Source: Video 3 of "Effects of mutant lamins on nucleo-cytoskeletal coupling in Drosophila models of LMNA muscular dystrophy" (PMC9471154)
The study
The authors express wild-type or mutant Lamin C (LamC, the only fly A-type lamin) in the body wall muscles of Drosophila larvae with the C57 Gal4 driver, and test how the nuclei of intact muscle fibers respond to mechanical force.

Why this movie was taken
It is one of a set of microharpoon tests on different genotypes. Here the muscles express LamC K521Q, a tail-domain (Ig-fold) substitution matching human R482Q. Third-instar larvae are dissected into muscle fillets in buffer with Hoechst 33342, which labels DNA and shows the muscle nuclei (bright on dark, single greyscale panel). A fine glass needle is inserted about 10-15 µm from the edge of one nucleus and pulled 30 µm away from it at 2 µm/s, along the long axis of the fiber. 20× objective with 1.6× Optivar; 13 frames, stated as one every 5 s; no clock or scale bar.

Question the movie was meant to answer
How do the position and shape of the nucleus near the needle respond when the nearby cytoskeleton is pulled?

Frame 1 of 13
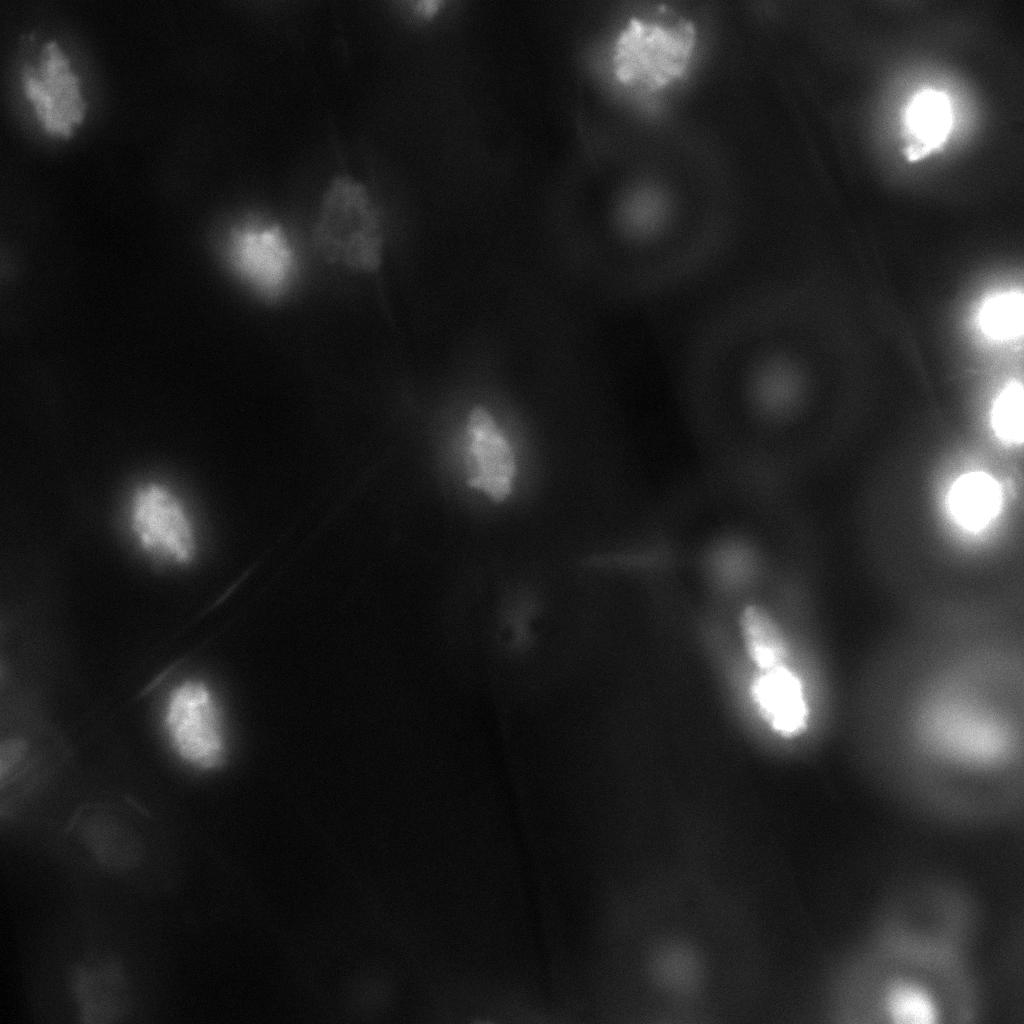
These are body wall muscle fibers of a third-instar larva, each a single syncytial cell whose nuclei are spaced along the contractile apparatus. Hoechst shows only their DNA, so the sarcomeres, microtubules and lamina that hold each nucleus are present but unseen. In muscle generally, LINC complexes (SUN and KASH proteins) span the nuclear envelope and tie the cytoskeleton to the lamina, where LamC helps set nuclear stiffness. Pulling the cytoplasm beside a nucleus therefore tests two things: how much force reaches the nucleus, which shows as displacement, and how far the nucleus yields, which shows as stretching. K521Q alters LamC's Ig-fold, a domain involved in protein binding, so it could affect either.

The needle is probably already in the muscle: a faint straight streak lies across the fiber about two-thirds of a nuclear length beyond the end of the central nucleus, as the stated 10-15 µm insertion predicts. Its visible tip sits about one nuclear length to the side of that nucleus, the likely test nucleus. The nucleus is modestly elongated along a steep axis, probably that of its fiber, with a small spur at the end facing the needle, so an uneven outline there precedes any pull. Its coarse DNA texture fits the large polyploid genomes of larval muscle. Blurred or very bright nuclei lie at other depths or may belong to other tissues; sharp neighbors, some beyond a faint fiber border, will serve as internal references.

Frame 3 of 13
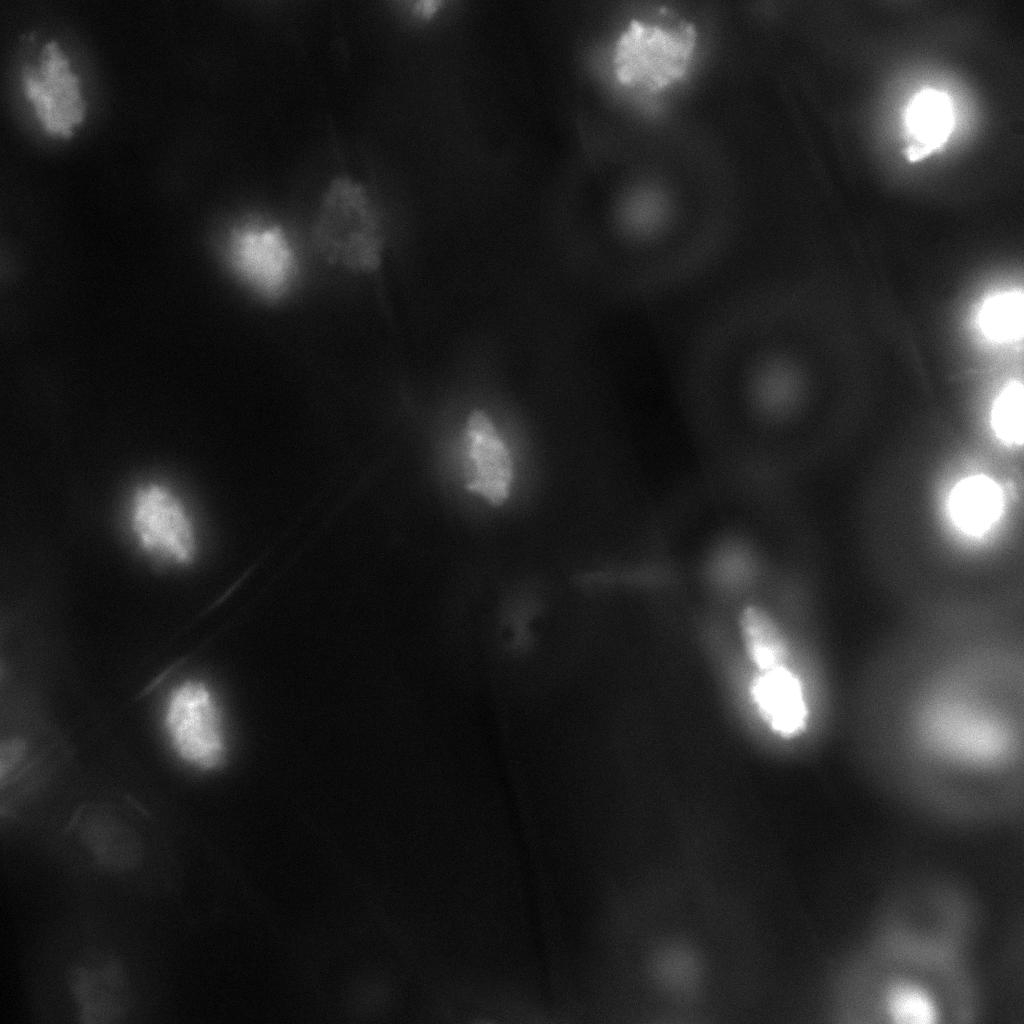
The muscle cytoplasm has just begun to take load, and the nearest nucleus is starting to follow. The needle stays still from frame 1 to 2, then by frame 3 advances roughly a sixth of a nuclear length along the fiber, away from the central nucleus, which supports that nucleus as the one under test.

This nucleus moves the same way by about 4% of its length, roughly a quarter of the needle's advance, and slips very slightly away from the needle's side. Its near and far ends move by similar amounts and its length is unchanged, so it is being carried rather than stretched. The sharp nuclei across the fiber border stay put, so the force appears local, probably dissipating through the myofibrils and other cytoskeleton before reaching the LINC complexes. One very bright nucleus far out on the needle's side also slides along the pull direction, but it was already doing so between frames 1 and 2 while the needle was still, so that motion is probably drift of another tissue and does not report the pull. It is too early to attribute this weak coupling to K521Q.

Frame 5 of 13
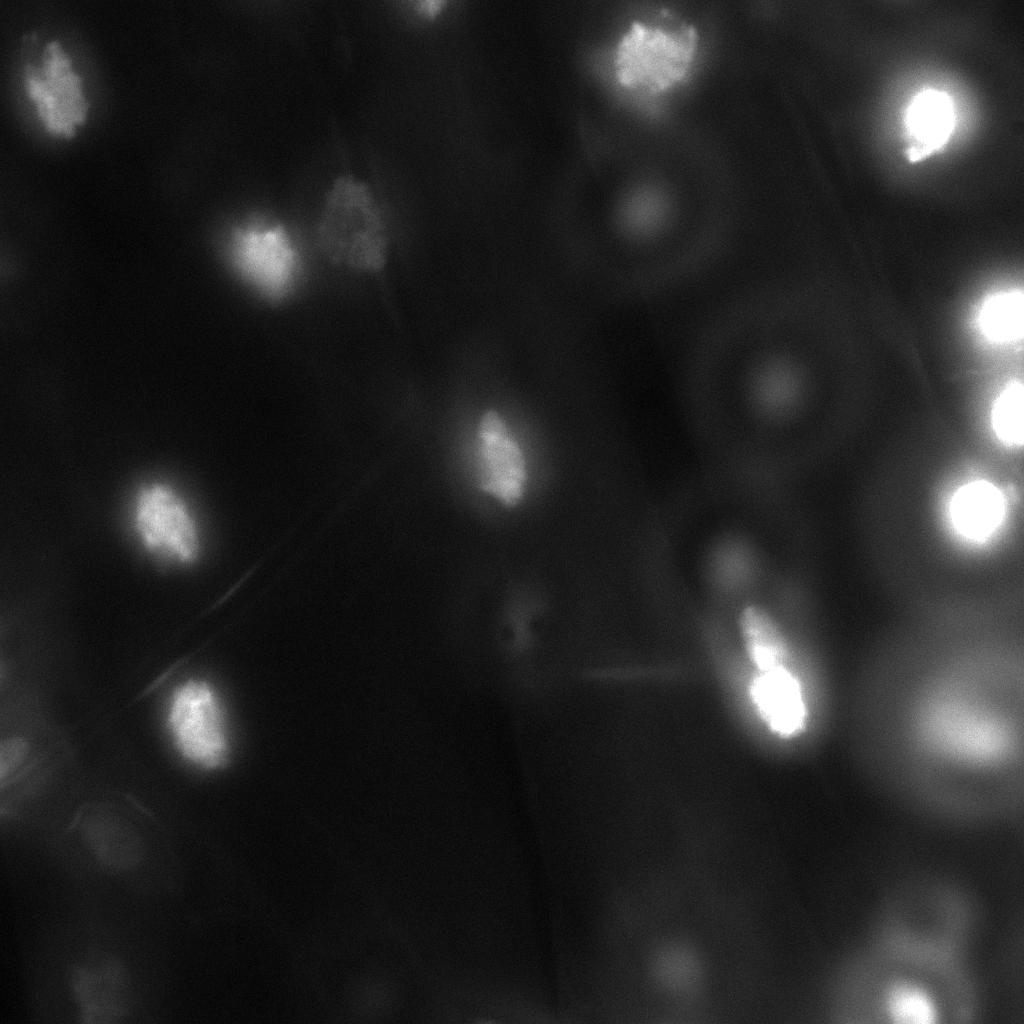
The test nucleus is being drawn sideways, toward the needle's track, more than along the pull. The needle advances by about one nuclear length, close to the stated 2 µm/s, while the nucleus moves across by roughly a seventh of its length, nearly all of it between frames 3 and 4. By frame 5 it has gained barely any ground along the fiber.

The faint fiber border beside the nucleus moves inward too, by almost as much near the needle and less further along the fiber. So the nucleus is probably riding with the edge of its own fiber as the loaded fiber is drawn in. Sharp nuclei beyond that border, still until now, follow by about a quarter as much. A pale strand also appears along the border beside the needle's tip, probably tissue gathered or stretched by the needle, which suggests the needle really grips this fiber.

The nucleus keeps its length to within about 2% and narrows by only a few percent; its small spur dims, which could be a slight roll or focus change. It is still carried without clear stretch. Little force along the fiber seems likelier than a stiff nucleus, given the small displacement: the needle may be shearing past myofibrils, or cytoskeletal links may be yielding. The shared sideways shift cannot be credited to LINC coupling, or to K521Q.

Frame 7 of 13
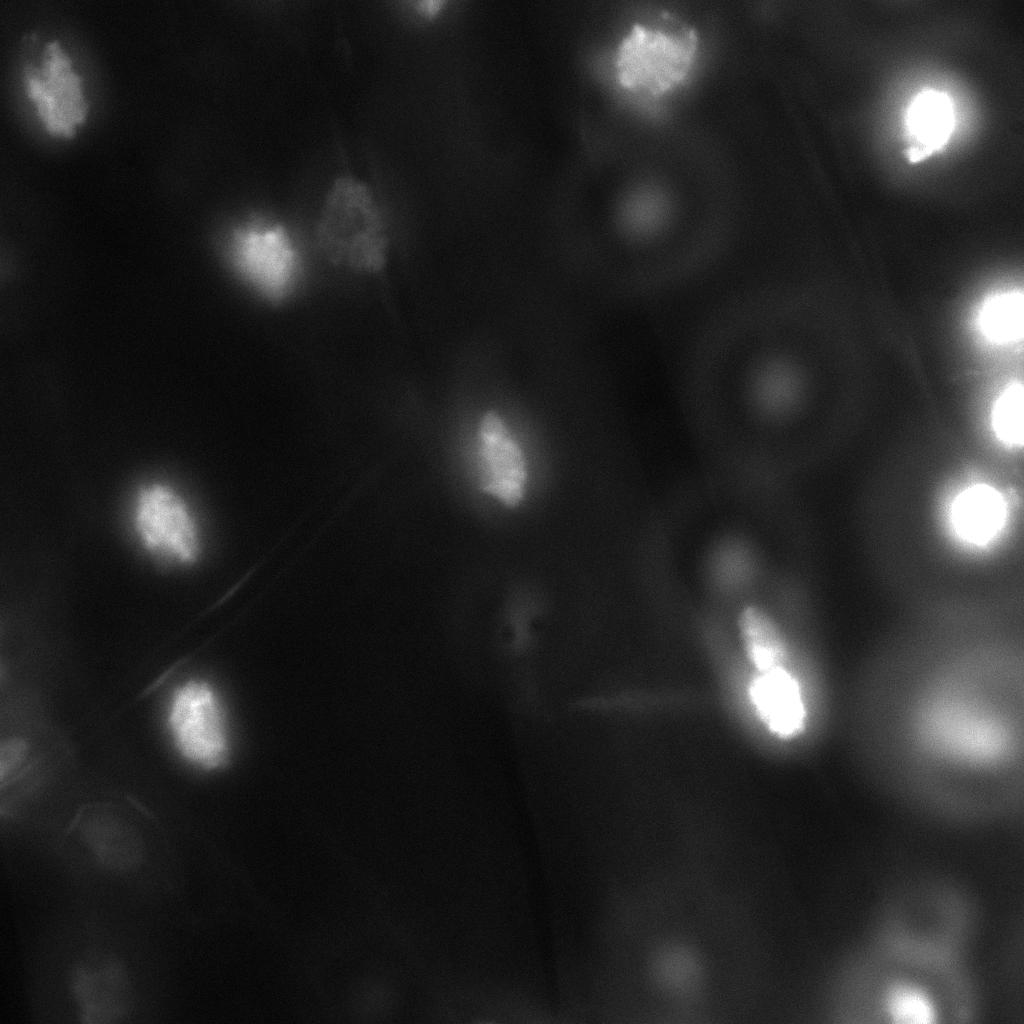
The muscle now seems to have taken the full pull, and the test nucleus is no longer following it. The needle moves about a third of a nuclear length further along the fiber from frame 5 to 6, then stops by frame 7, as expected if the 30 µm pull, which should last about 15 s, is over. The nucleus moves barely, if at all, and keeps its length, outline and DNA texture.

Its total gain along the pull is only about 1 µm, some 6% of its length. In this study's wild-type LamC movie, a pull of the same length carries the nucleus along the fiber by about 60% of its length. The widening gap here must be taken up between needle and nucleus, probably by stretched, sheared or torn cytoskeleton. The pale strand beside the needle's tip is now clearer, so some of the strain is concentrated close to the needle.

The nucleus holds its sideways shift, without creep or recoil, so residual tension may balance its anchorage, or the tissue may have yielded permanently. Weak force delivery still fits better than a stiff nucleus. The contrast with wild type is in the direction of weaker coupling, but with one pull of each it cannot be assigned to K521Q.

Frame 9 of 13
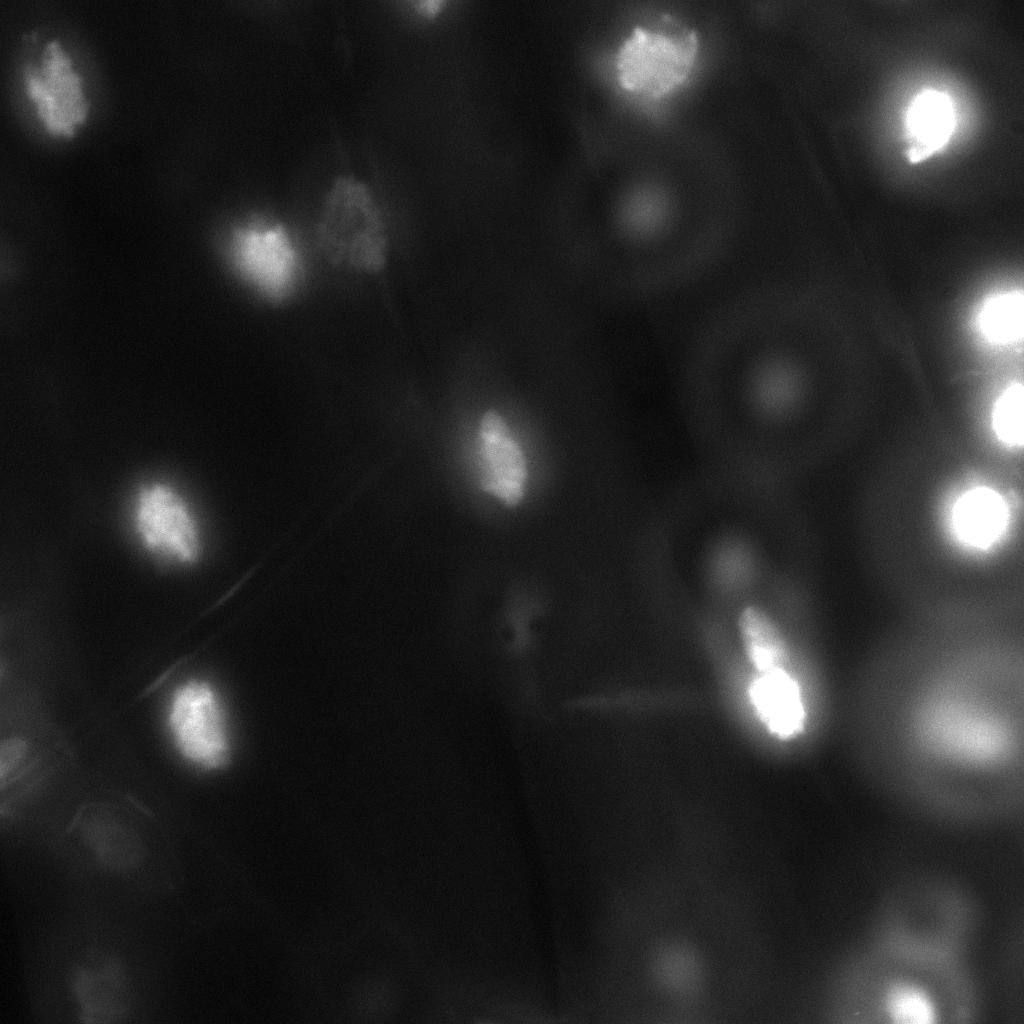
The muscle is holding still under a stationary needle, with no visible creep or recoil over roughly 10 s. The test nucleus keeps its sideways offset, length, tilt and DNA texture, and the sharp nuclei across the fiber border do not shift appreciably. The needle stays in place, confirming that the pull is over. Only the very bright nucleus far out on the needle's side keeps sliding slowly, as it did before the pull, so it is not reporting muscle tension.

The pale strand beside the needle's tip persists unchanged, so the tissue there stays distorted. A viscoelastic cytoplasm held at fixed strain can lose tension while hardly moving, so this stillness does not show that the force persists. It does argue against a slow, delayed transfer of load to the nucleus, and against late slippage of its anchors large enough to let it spring back. Any fast yielding or tearing near the needle probably finished during the pull. Balanced residual tension and permanent rearrangement remain equally possible; only withdrawing the needle could separate them. The fibers also show no twitch, so active contraction is not disturbing this reading.

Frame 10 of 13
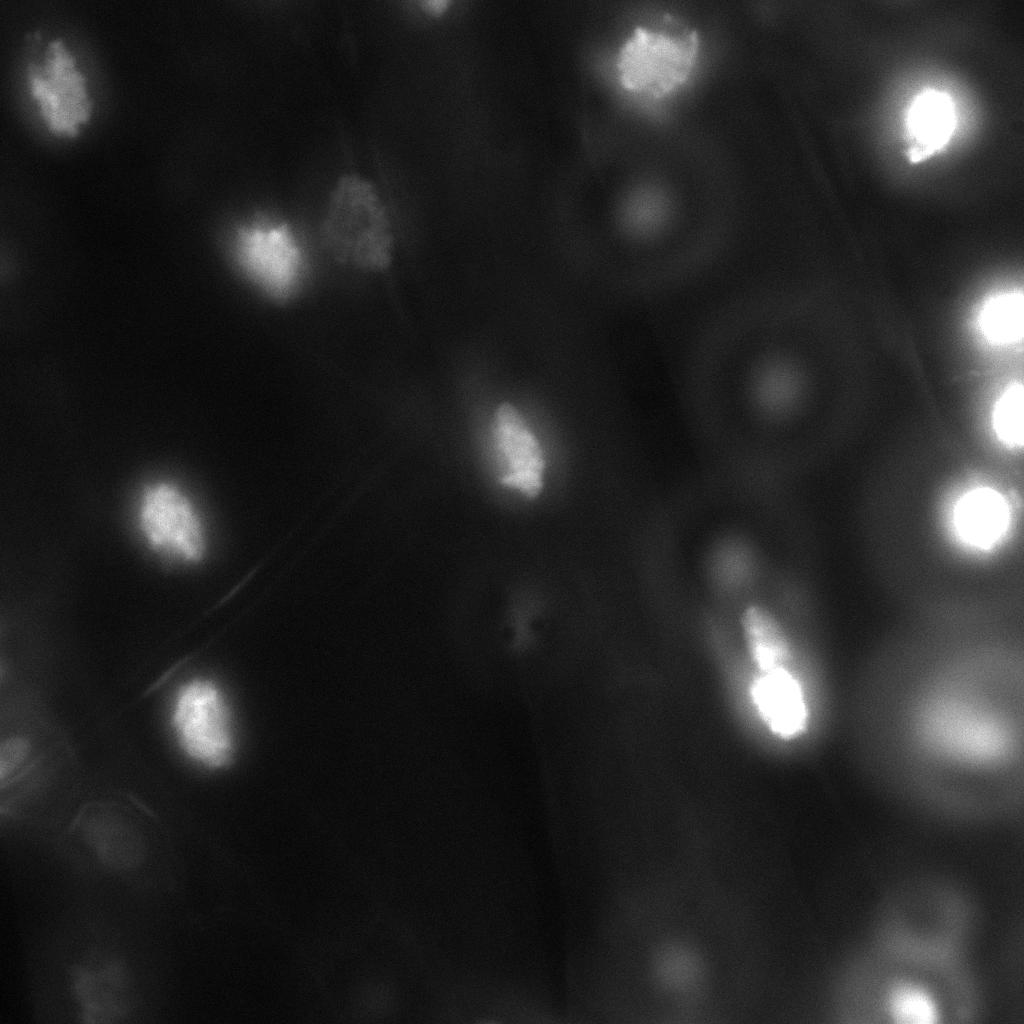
The muscle has probably just been released, because the needle streak vanishes, the pale strand beside its tip disappears, and tissue that had held still shifts within one interval. The test nucleus moves across the fiber by nearly a fifth of its length, toward the side where the needle lay, and back along the fiber by about 7% of its length, against the pull. The fiber border near the needle's last position moves across by about the same amount, and nuclei beyond the border by about a quarter as much.

The backward step fits elastic recoil, and with loss of the strand it suggests that some tension had survived the hold. The sideways step is not recoil of the loading shift, because it continues in the same direction. Drag by a needle leaving along its shaft is more likely: in this study's Luciferase RNAi and LamC R564P movies, the nucleus also steps across by a similar amount toward the needle's side when the needle goes, so this is not peculiar to K521Q. A short faint patch remains near the needle's last track, possibly a wound edge or folded tissue.

The nucleus keeps its length to within a few percent, but its texture changes: a bright DNA spot toward the far end fades and the spur near the needle end sharpens again. A small roll, tilt or focus change could do this. It is again carried with little deformation, together with its fiber edge, so the motion cannot be credited to LINC coupling alone.

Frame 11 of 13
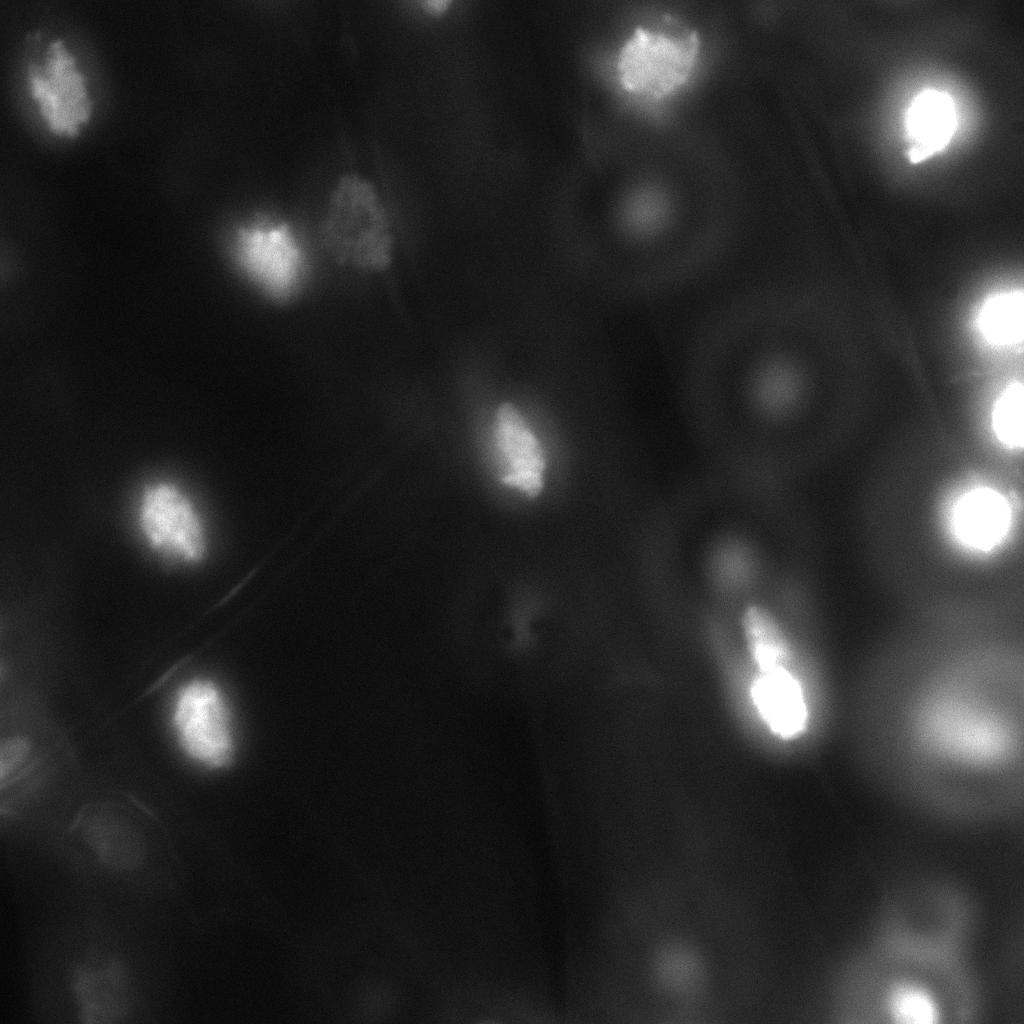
The muscle has settled in its new position, with almost no further movement in the roughly 5 s since the needle streak vanished. The test nucleus keeps its position, length, tilt and DNA texture, and its sharp neighbors hold still too, so the shift seen in frame 10 was essentially finished within one frame interval. For the small step back along the pull, a fast elastic response fits that better than slow viscous flow, although any creep too small to see would be missed.

The sideways offset also stays. Elastic release of the pull should have carried the nucleus back toward its starting side, and it has not, so this offset is better read as tissue displaced sideways, probably by the leaving needle, and now lodged there. The faint patch near the needle's last track persists, so it was not a passing flicker, though its nature is unknown. The altered DNA texture persists as well, while the uneven lower edge resembles the spur this nucleus had before the pull, so neither shows new damage. With no new strain or recovery of shape, this interval adds nothing about nuclear stiffness or K521Q.

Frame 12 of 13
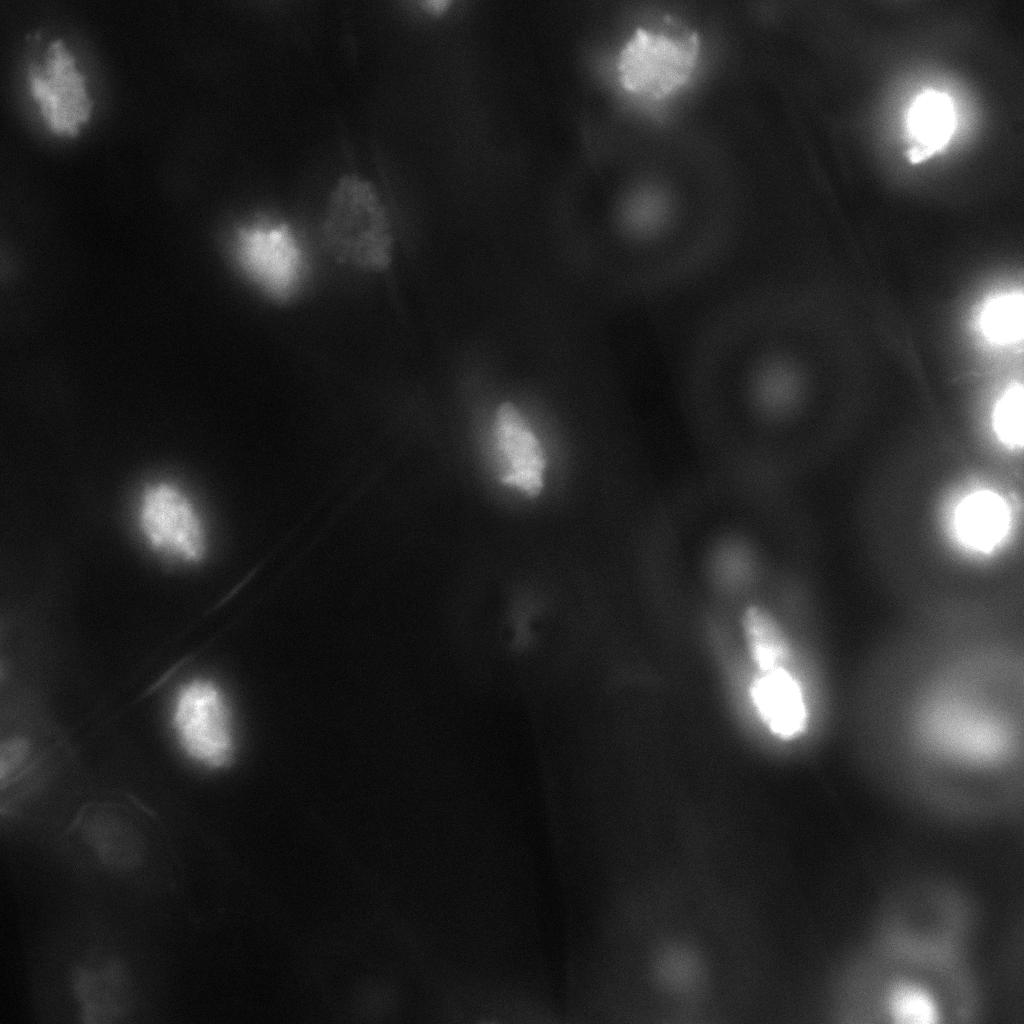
The muscle remains at mechanical rest about 10 s after the probable release, with the test nucleus keeping its position, length, tilt and DNA texture. Its sharp neighbors across the fiber border also stay put. One very bright nucleus far out on the needle's side advances by about another 2% of a nuclear length along the old pull direction. It has crept this way since before the pull, so with the needle gone this is drift of other tissue and not relaxation of the fiber.

This second still interval makes a slow viscous tail to the recoil less likely. Whatever elastic tension was left after the hold seems to have been spent within one frame interval, and the sideways displacement is stable on this timescale. The nucleus's uneven lower edge and altered DNA texture persist unchanged. Because a spur stood at that edge before the pull, the edge itself is no sign of lasting deformation; the altered texture could be a stable roll, tilt or focus difference. The stillness cannot separate weak LINC coupling from damaged cytoskeleton, so it says nothing new about K521Q.

